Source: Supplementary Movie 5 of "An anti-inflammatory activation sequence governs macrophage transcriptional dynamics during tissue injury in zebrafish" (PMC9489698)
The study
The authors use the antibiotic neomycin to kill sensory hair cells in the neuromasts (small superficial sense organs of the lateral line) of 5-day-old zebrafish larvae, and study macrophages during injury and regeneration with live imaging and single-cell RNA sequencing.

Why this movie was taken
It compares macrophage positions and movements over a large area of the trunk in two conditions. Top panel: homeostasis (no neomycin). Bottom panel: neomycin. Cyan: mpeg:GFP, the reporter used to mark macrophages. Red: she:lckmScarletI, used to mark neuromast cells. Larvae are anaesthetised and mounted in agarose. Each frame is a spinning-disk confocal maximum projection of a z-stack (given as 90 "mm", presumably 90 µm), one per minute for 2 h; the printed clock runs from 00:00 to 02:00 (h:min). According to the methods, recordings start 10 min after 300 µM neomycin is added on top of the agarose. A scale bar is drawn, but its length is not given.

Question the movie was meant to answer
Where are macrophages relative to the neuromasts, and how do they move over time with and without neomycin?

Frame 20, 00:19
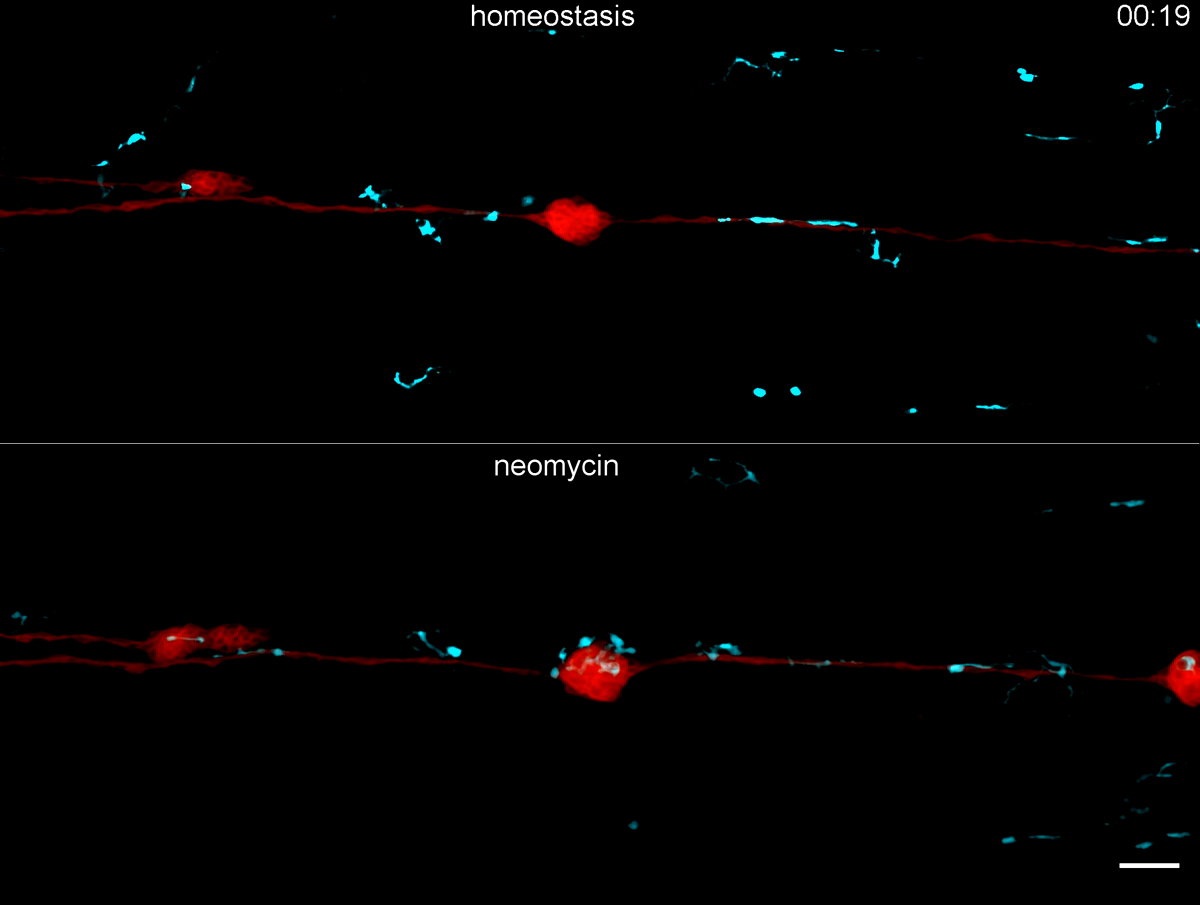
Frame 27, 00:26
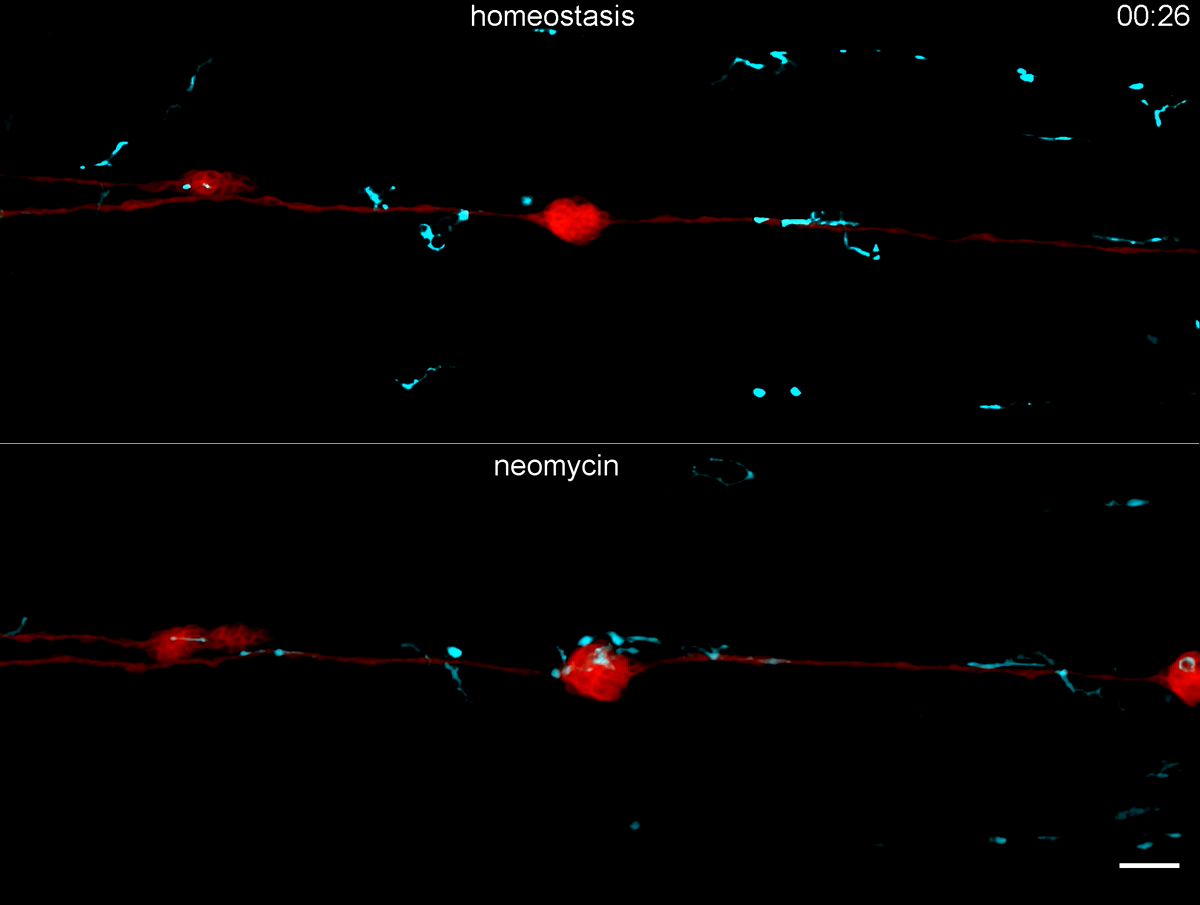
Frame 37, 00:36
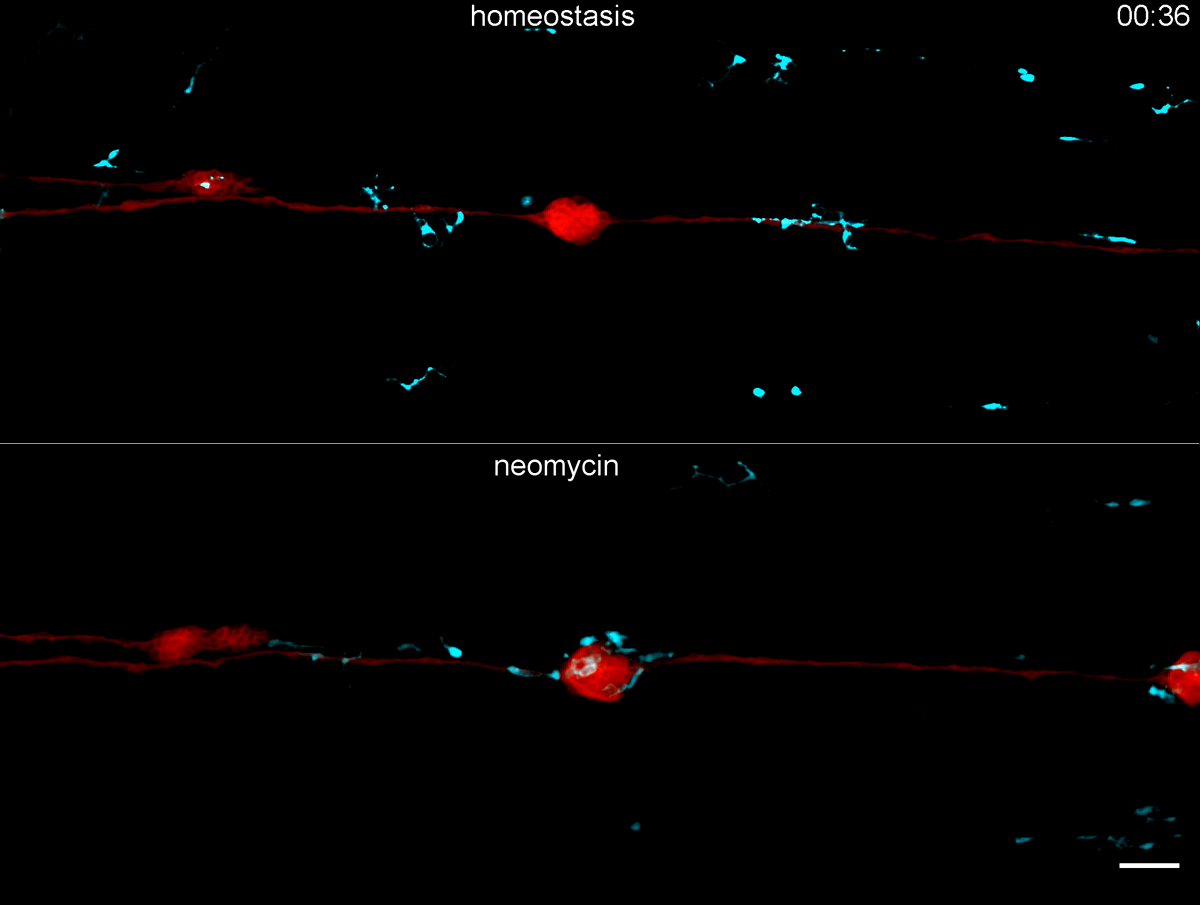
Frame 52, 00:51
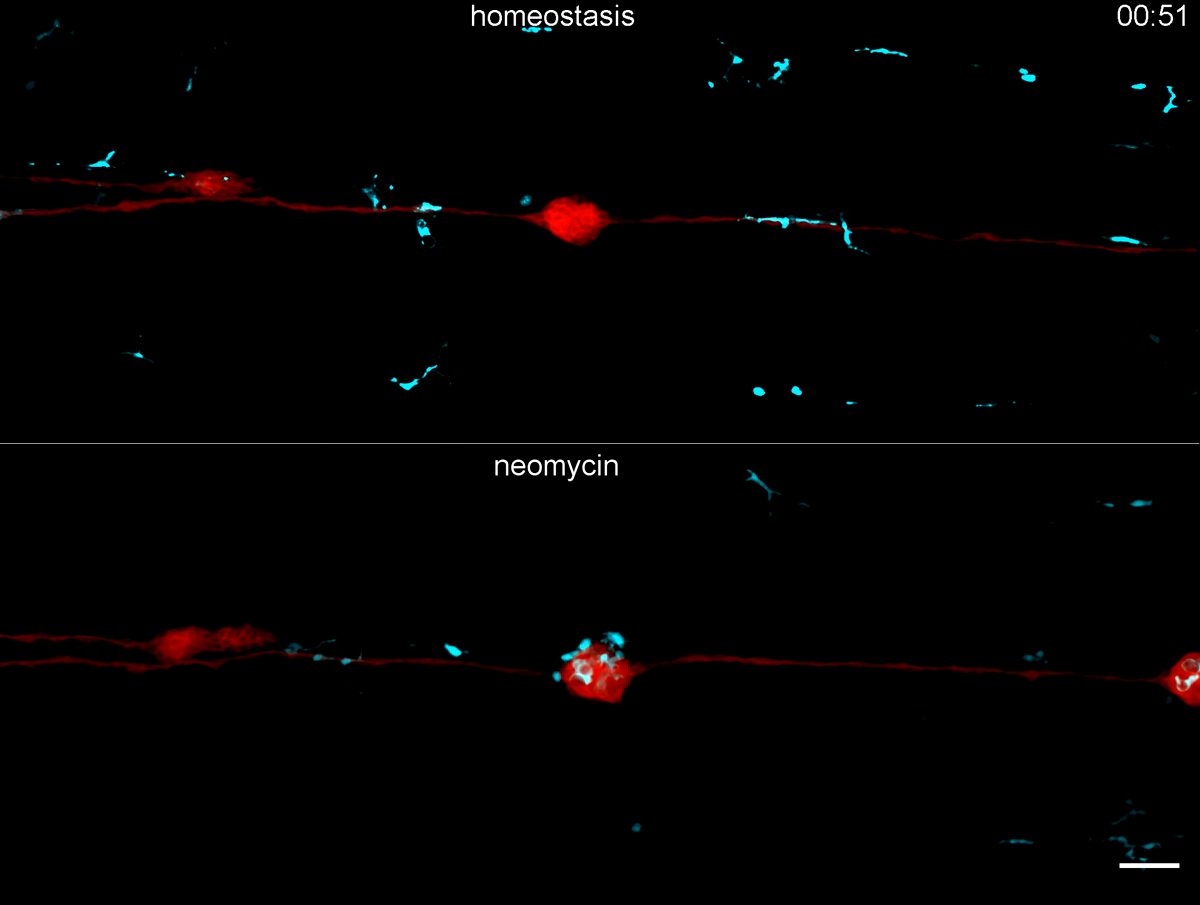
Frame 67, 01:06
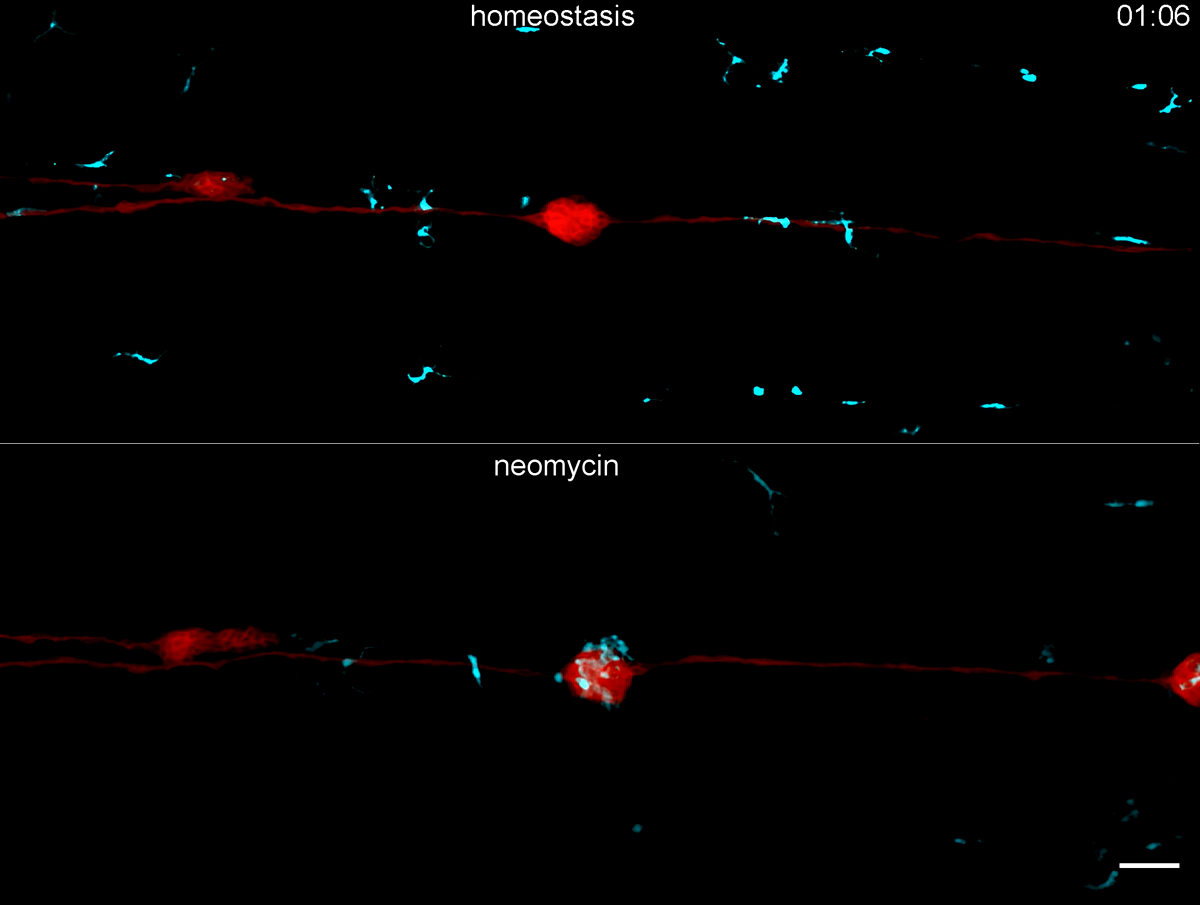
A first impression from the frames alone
Two adjacent macrophages respond oppositely to the same injured neuromast. Seen: a branched mpeg:GFP cell and a compact, brighter cell lie side by side on the strand. From about 00:24 the branched cell crosses ventrally, passes its neighbour and is at the organ by 00:36. The compact cell is closer, yet it only reshapes: it sends out and withdraws processes (00:41-00:48), spans the strand (about 01:05), swings dorsally (about 01:40) and is still off the organ at 02:00. Distance and general immobility do not explain this, because the cell is close and keeps changing shape. Inference: the two cells may differ in state or identity, such as receptor level, earlier engulfment or a metaphocyte-like type. Compact shape and bright reporter might mark the non-responder, although depth also changes brightness.

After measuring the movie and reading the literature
Two neighbouring macrophages differ in answering an injury
Beside one injured sense organ in one larva, a branched macrophage travelled to the organ within about 37 minutes while a rounder neighbour that began closer stayed almost still for 40 minutes, then drifted nearer without touching it; the study already counts such bystander cells, and one pair cannot show whether shape or brightness marks them.

The cause of this contrast cannot be tested here: it rests on one pair of cells in one larva, in a projection, with one reporter. What can be checked is the behaviour.

In the neomycin-treated larva two mpeg:GFP cells sit together on the lateral-line strand and their early behaviour does diverge. The branched cell starts farther out (about 150 µm from the organ's centre, taking the scale bar as 50 µm), crosses the strand past its neighbour at frames 20-27, and its front reaches the organ at frames 37-38. The compact cell stays at 121-122 µm through frame 37. The masks fuse for four frames, but the compact body never shifts, so a swap is unlikely.

The compact cell does not merely reshape on the spot. After about frame 40 it moves three times faster, loses its round form and ends at 83 µm with its edge gap roughly halved. Its response is late and incomplete, not opposite.

Whether shape or brightness marks the bystander is undecided. At 100-150 µm in this larva the single compact bright cell fails to arrive, while the branched one and about three dimmer strand cells do, which favours the idea. Against it, a dim neighbour is not seen to arrive, and two of five compact bright spots appear to join the organ; but those two began 28-31 µm away, so distance confounds them. The brightness contrast is partly a display effect, since the peaks are equal at frame 19. In Movie 4 the near cell that stays outside is branched; neither extra movie repeats the contrast.

The source paper already has the category. Fig. 1e shows effectors and non-effectors starting at overlapping distances, and Fig. 1f a mean drift of non-effectors toward the organ. In the review file the authors state that some non-effectors are drawn toward the neuromast but never invade, that no more than three or four cells are seen inside, and that they found no molecular clue to who becomes an effector. Another study sorts lateral-line macrophages into staying, patrolling and fast classes.

Some measurements do not fit the simple account. The compact cell is no faster than the homeostasis mean in Fig. 1g. Other cells were still arriving during its quiet 40 minutes, so crowding does not explain them. The farther cell went, so distance does not explain the pair. A state difference, a metaphocyte, another layer or chance all remain possible. The finding is real in outline, ordinary in kind and untested as a marker.

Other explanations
(a) Different pre-existing state (receptor level, earlier engulfment): about 15%, with 7% or less that compact shape and bright reporter mark it. For: same place, opposite outcome; at 100-150 µm in this larva the only compact bright cell fails to arrive, while the branched neighbour and, by eye, about three dimmer cells on the strand to the right reach the organ by frames 32-38. Against, all weak: at frame 16 five spots are compact (axis ratio 1.5 or less) and bright (peak 187 or more) within 125 µm. Of these 2 (dorsal rim) spread and appear to join the organ mass by frames 60-70, 1 sits at the pole without spreading until about frame 101, 1 small spot is unclear, and 1 is the cell in question. The two that join begin only 28-31 µm out, so distance confounds them. A dim neighbour is not seen to arrive, and the compact cell itself later elongates. No red cargo shows in it (mean red 2-7 of 255), but digested or unlabelled cargo would not show.
(b) Metaphocyte or another mpeg1-positive non-macrophage: about 8%. For: mpeg1:GFP is not macrophage-specific; metaphocytes are amoeboid and lack a phagocytic response to injury. Against: there amoeboid metaphocytes are highly motile and branched macrophages stay put, the reverse of this pair, in older fish (22 dpf).
(c) Different tissue layer: about 5% as the sole cause; not testable in a 90 µm projection. Both cells cross the strand only in projection.
(d) Tracking swap, drift or repeated frames: 2% or less.

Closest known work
Nearest: PMC9489698 (source, opened): same class of nearby non-invading macrophages in the same experiment, plotted across 8 larvae per condition. Left as new: only this one side-by-side pair with the nearer cell failing, and the untested idea that starting shape or brightness predicts it. PMC9285731 (opened in passages): tracks macrophages along the injured zebrafish lateral line and sorts them into 'Stay', 'Patrol' and 'Flash'; macrophages become compact and round after the neuromast is destroyed. It differs in using metronidazole ablation of whole neuromasts over hours to days. PMC7820375 (opened in passages): the neomycin response is mainly by macrophages already nearby; fixed samples, no neighbour-by-neighbour fate. PMC7237208 (opened in passages): amoeboid mpeg1-positive metaphocytes against branched macrophages in 22-day skin; a lead on identity only.

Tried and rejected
I first read the two rim cells as evidence against the shape rule; a check shows they start 28-31 µm from the organ, so that test is confounded and the verdict was changed from 'not supported' to 'cannot tell'. A brightest-spot tracker jumped from the crossing cell onto the compact cell at frame 26 and locked pairs of homeostasis seeds onto one cell, so those speeds were not used; the crossing cell was taken from segmented components. That run stopped with an indexing error at an image edge. A first crop was too low and was redone. An automatic distance list for the dorsal cell in Movie 4 breaks it into fragments; only the qualitative reading is used. Searches for wound-refractory macrophages that had eaten corpses gave leads mainly in fly; none was opened.

